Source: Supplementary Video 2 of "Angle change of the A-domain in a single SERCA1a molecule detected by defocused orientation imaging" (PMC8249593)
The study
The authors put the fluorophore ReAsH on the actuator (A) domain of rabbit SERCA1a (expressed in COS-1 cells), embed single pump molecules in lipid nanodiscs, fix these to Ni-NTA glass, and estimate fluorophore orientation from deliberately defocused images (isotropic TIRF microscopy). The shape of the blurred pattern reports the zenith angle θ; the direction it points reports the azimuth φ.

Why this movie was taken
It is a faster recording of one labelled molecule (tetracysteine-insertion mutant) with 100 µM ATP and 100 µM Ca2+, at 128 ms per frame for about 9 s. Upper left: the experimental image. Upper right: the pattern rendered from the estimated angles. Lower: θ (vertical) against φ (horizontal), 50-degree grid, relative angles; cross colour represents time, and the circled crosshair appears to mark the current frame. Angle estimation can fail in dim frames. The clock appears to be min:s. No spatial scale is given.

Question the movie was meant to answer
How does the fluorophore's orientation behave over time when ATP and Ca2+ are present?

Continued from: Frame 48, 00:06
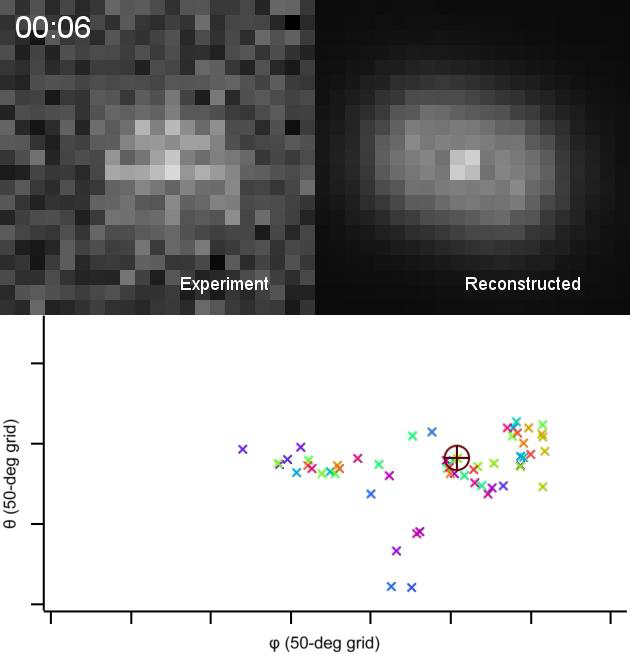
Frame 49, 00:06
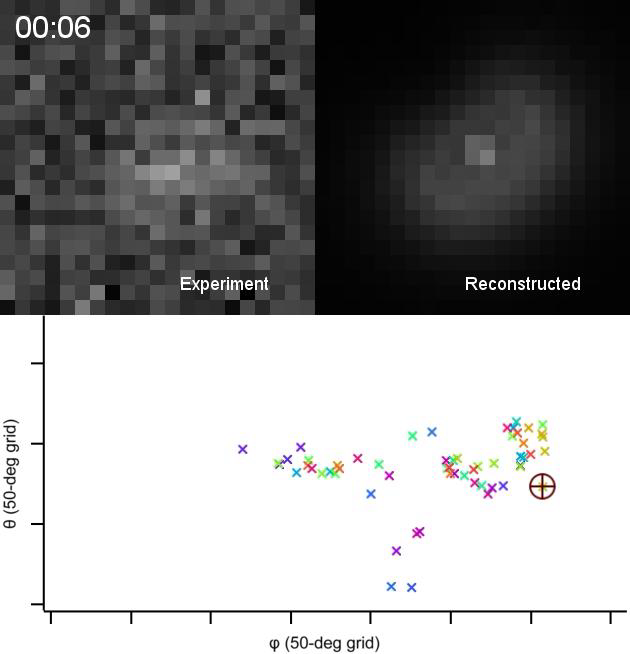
The pump's A-domain dye leaves the inner edge of the higher-φ group for its far edge: φ rises by about 55 degrees and θ falls by nearly 20. The fitted ring's long axis turns across to the opposite diagonal, so a half-turn error is not needed to explain the step and would not shrink it. The A domain may have swung between the two preferred orientations I proposed within this group, as a pump pausing in more than one pose could do; thermal domain, dye or nanodisc rocking would look the same.

φ deserves more trust than θ here. ReAsH's raw patch is stretched along the fitted diagonal, but an untilted, symmetric ring matches it as well as the tilted one. Other estimates, some time-coded close to this one, share this φ, but they sit 20 to nearly 40 degrees higher in θ, leaving this tilt isolated. ReAsH has also dimmed to roughly half, probably through its own photophysics. The lower tilt may therefore be brief wobble or fit error, not another arrangement of the pump.

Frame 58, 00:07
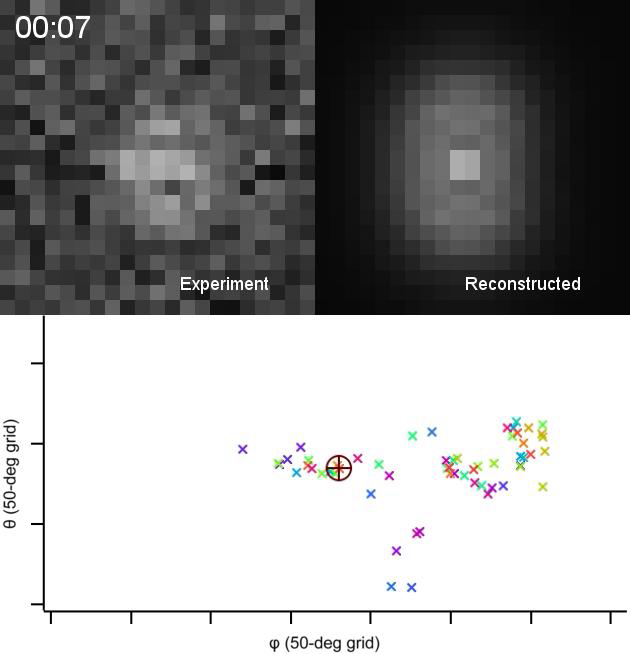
The pump's A-domain dye lingers at the far edge of the higher-φ group, then moves through the inner-edge knot to the lower-φ group. For four successive fits, about half a second, φ changes by only some 10 degrees, while θ settles over 20 degrees above the previous dim fit as soon as ReAsH brightens. That supports treating the isolated low tilt as fit error or brief wobble.

One bright fit then jumps to the lower-φ group, but its raw patch is stretched nearly at right angles to the fitted ring, so this brief visit is doubtful. ReAsH dims and orientation is lost for one frame, probably in a blink, and the dye reappears at the far edge with its heading almost unchanged. φ then falls by nearly 50 degrees to the knot and by nearly 70 more to the current fit, with θ easing and then steady. The current raw patch supports the lower-φ orientation, and the axis turns about as far as φ, so no half-turn error is needed for these steps.

A half-second stay followed by two fast turns could suit an A domain waiting at a slow step of pumping and then moving on. Thermal hopping or dye or nanodisc rocking fits equally well.

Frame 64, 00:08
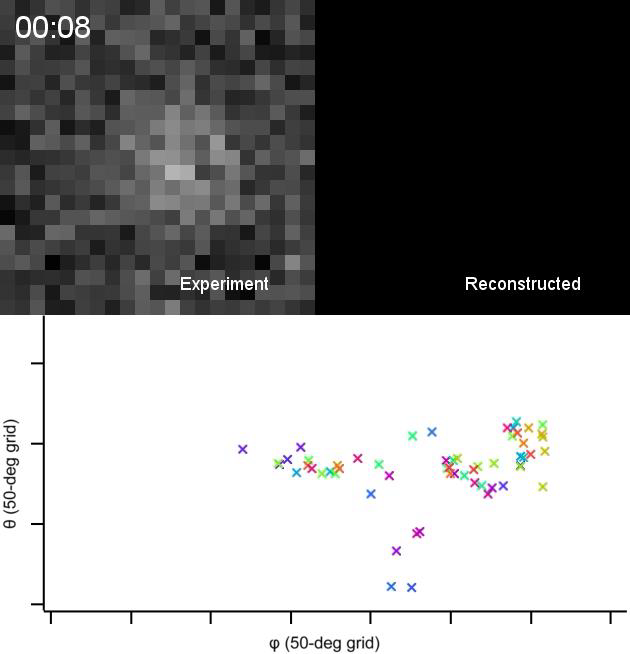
The pump's A-domain dye keeps turning from the lower-φ group, through the far edge of the higher-φ group, to the inner-edge knot, where orientation is lost. φ first slips about 20 degrees lower, then reads about 130 higher with θ up 20 within one exposure. It holds near there for two fits, then falls roughly 50 over the next two, with θ easing down.

The jump looks large only because φ is counted through a half-turn. The dipole has no head or tail and lies nearly parallel to the glass, so the short way its axis turns about 50 degrees, in the same direction as the slips before and after it. The raw patches support that order until the last fit, whose image is too weak in shape to fix an axis. Over about half a second the axis has moved roughly 90 degrees, mostly one way with a short pause.

An A domain stepping through pump poses could do this, although thermal hopping or dye or nanodisc rocking could too, and one such run does not show steady rotation. ReAsH still emits, so this gap is not bleaching.

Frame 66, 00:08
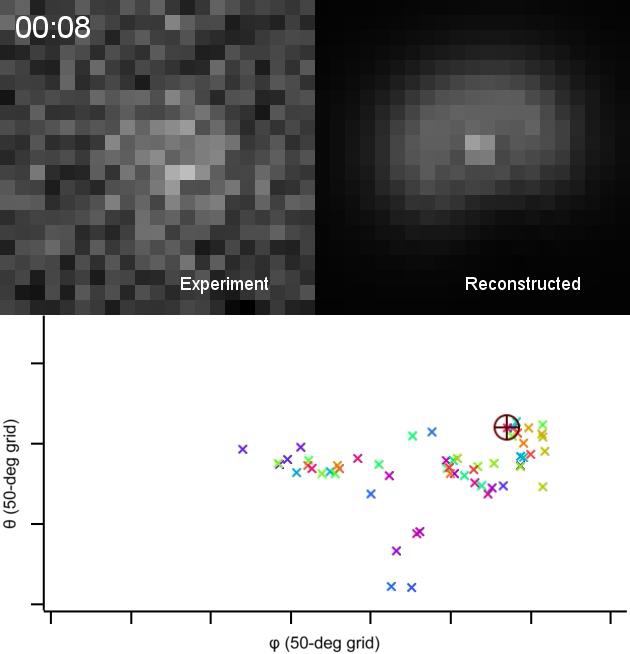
The pump's A-domain dye is fitted again, apparently back at the high-θ arrangement of the higher-φ group. Across a gap of two unfitted exposures, φ rises by about 35 degrees and θ by roughly 25, ending within about 5 degrees of several earlier estimates. If the fit is right, the A domain has reversed its recent turn and revisited a favoured pose, as it might during pumping, or by thermal hopping or nanodisc rocking.

The raw image leaves that uncertain. Its halo is deficient on the same side as the one-sided fitted crescent, which makes a half-turn error less likely, but its stretch would suit an axis almost at right angles to the fitted one at least as well. ReAsH kept emitting through the gap, and the second unfitted patch is also stretched along a different axis from this fit. The A domain or dye may therefore have been turning onward, rather than back, during those exposures, though noise remains possible. No E1 or E2 state follows.

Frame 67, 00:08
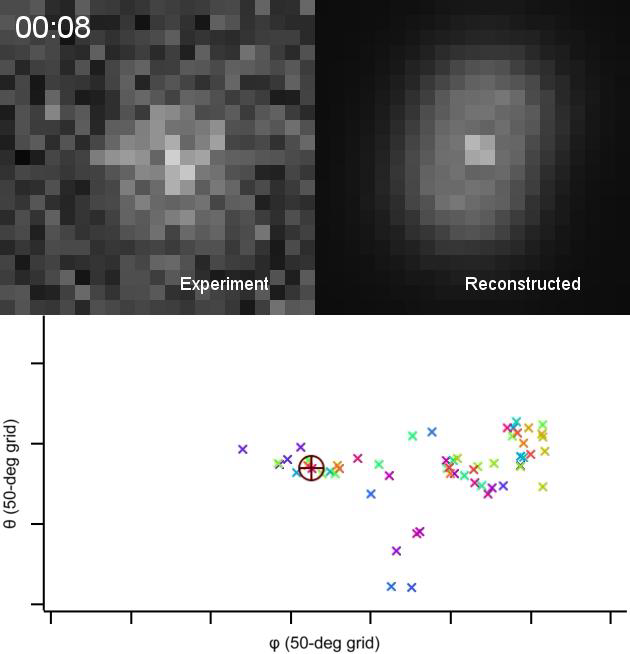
The pump's A-domain dye is back in the lower-φ group: φ reads about 120 degrees lower than in the last fit and θ about 25 lower. It lands among several earlier estimates, within a few degrees of where it sat before its last fast turn about a second ago. The raw patch supports this axis, despite a sideways arm that the steep, nearly symmetric fitted ring does not predict, and ReAsH has brightened.

The return is more certain than the path. If the last fit was right, the dipole turned about 60 degrees the short way, back to where it started. That fit matched its image poorly, however, and a continued turn in the earlier direction would also return a dipole with no head or tail to this orientation after half a revolution. Back-and-forth motion and onward turning therefore remain possible.

An A domain swinging between E1- and E2-like poses could make such a return. About a second is longer than the mean cycle of purified rabbit SERCA at 37 °C, roughly a third of a second (from the activity in PMC10608927), but the temperature here is not given. Thermal hopping, or dye or nanodisc rocking, remains equally possible.

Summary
SERCA1a uses ATP to move Ca2+ across a membrane. In structures from other work, its A domain turns about 90 degrees between E1P and E2P (PMC8501872). Here ReAsH follows one A domain, provided dye and nanodisc do not move independently.

The dye began nearly parallel to the glass, beside the lower-φ group, and moved to the higher-φ group within one exposure at 00:00. Low-θ fits came at 00:00, 00:01 and 00:02 to 00:03, the last two of them contradicted by the raw images. At 00:03 it made a reversible trip to lower φ, staying about a quarter second. Around 00:04 to 00:05 it started towards lower φ, fell back, then crossed during a dark gap. Another round trip followed at 00:05, then about half a second at the far higher-φ edge around 00:06 to 00:07. From 00:07 to 00:08 it turned through both groups and ended in the lower-φ group. Orientation was lost in nine frames, but later light excluded bleaching.

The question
With ATP and Ca2+ present, the fluorophore reorients repeatedly and irregularly, with clear returns. θ mostly stays within about 25 degrees of parallel to the glass. φ spans nearly 190 degrees, but a dipole has no head or tail, so the ends of that range nearly coincide. All nine one-exposure φ jumps above 90 degrees amount to axis turns of about 40 to 60 degrees, and the median step is near 40. Many turns finish within about one 128 ms exposure, separated by short stays.

The movie answers the descriptive question partly. The 00:03 and 00:05 round trips show the revisits best, and the fits around 00:06 to 00:07 show the clearest stay. Noise and gaps leave tilts, paths and dwell times uncertain. It does not show that ATP drives the motion: this is one molecule without an ATP-free comparison, and no orientation identifies a state. The companion recordings also contain ATP; one at 1 µM ATP reorients too, but at 1 s per frame it is not a control.

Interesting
1. Estimates gather at an inner-edge knot, a far higher-φ edge and a lower-φ group, all revisited. As dipole axes, the far edge lies between the knot and the lower-φ group, so these may be stops along one arc, not two separate groups. They could be A-domain poses. Confidence is moderate for the clusters, low for their meaning. Compare many molecules held in Ca2+-bound E1 (Ca2+ with AMPPCP) or E2 (thapsigargin with EGTA), treat φ as a dipole axis, and test clustering with a hidden Markov model.

2. The lowest θ fits came by 00:03. The first two match their images acceptably, so the nanodisc or dye may have tilted early and then settled; the later three match worse than an untilted dye, and the two lowest lack the predicted dark centre. Confidence in real tilting is low. Add a second dye on a fixed part of the pump or nanodisc, and refit simulated noisy images.

3. Orientation was sometimes lost while ReAsH was bright (00:03, 00:04), and the raw pattern changed through a gap at 00:08. Several unfitted patches still stretched along one direction, so fit failure is likely for some, but the A domain or dye may also move within one exposure. Confidence is low. Use shorter exposures with brighter dyes, with and without ATP.

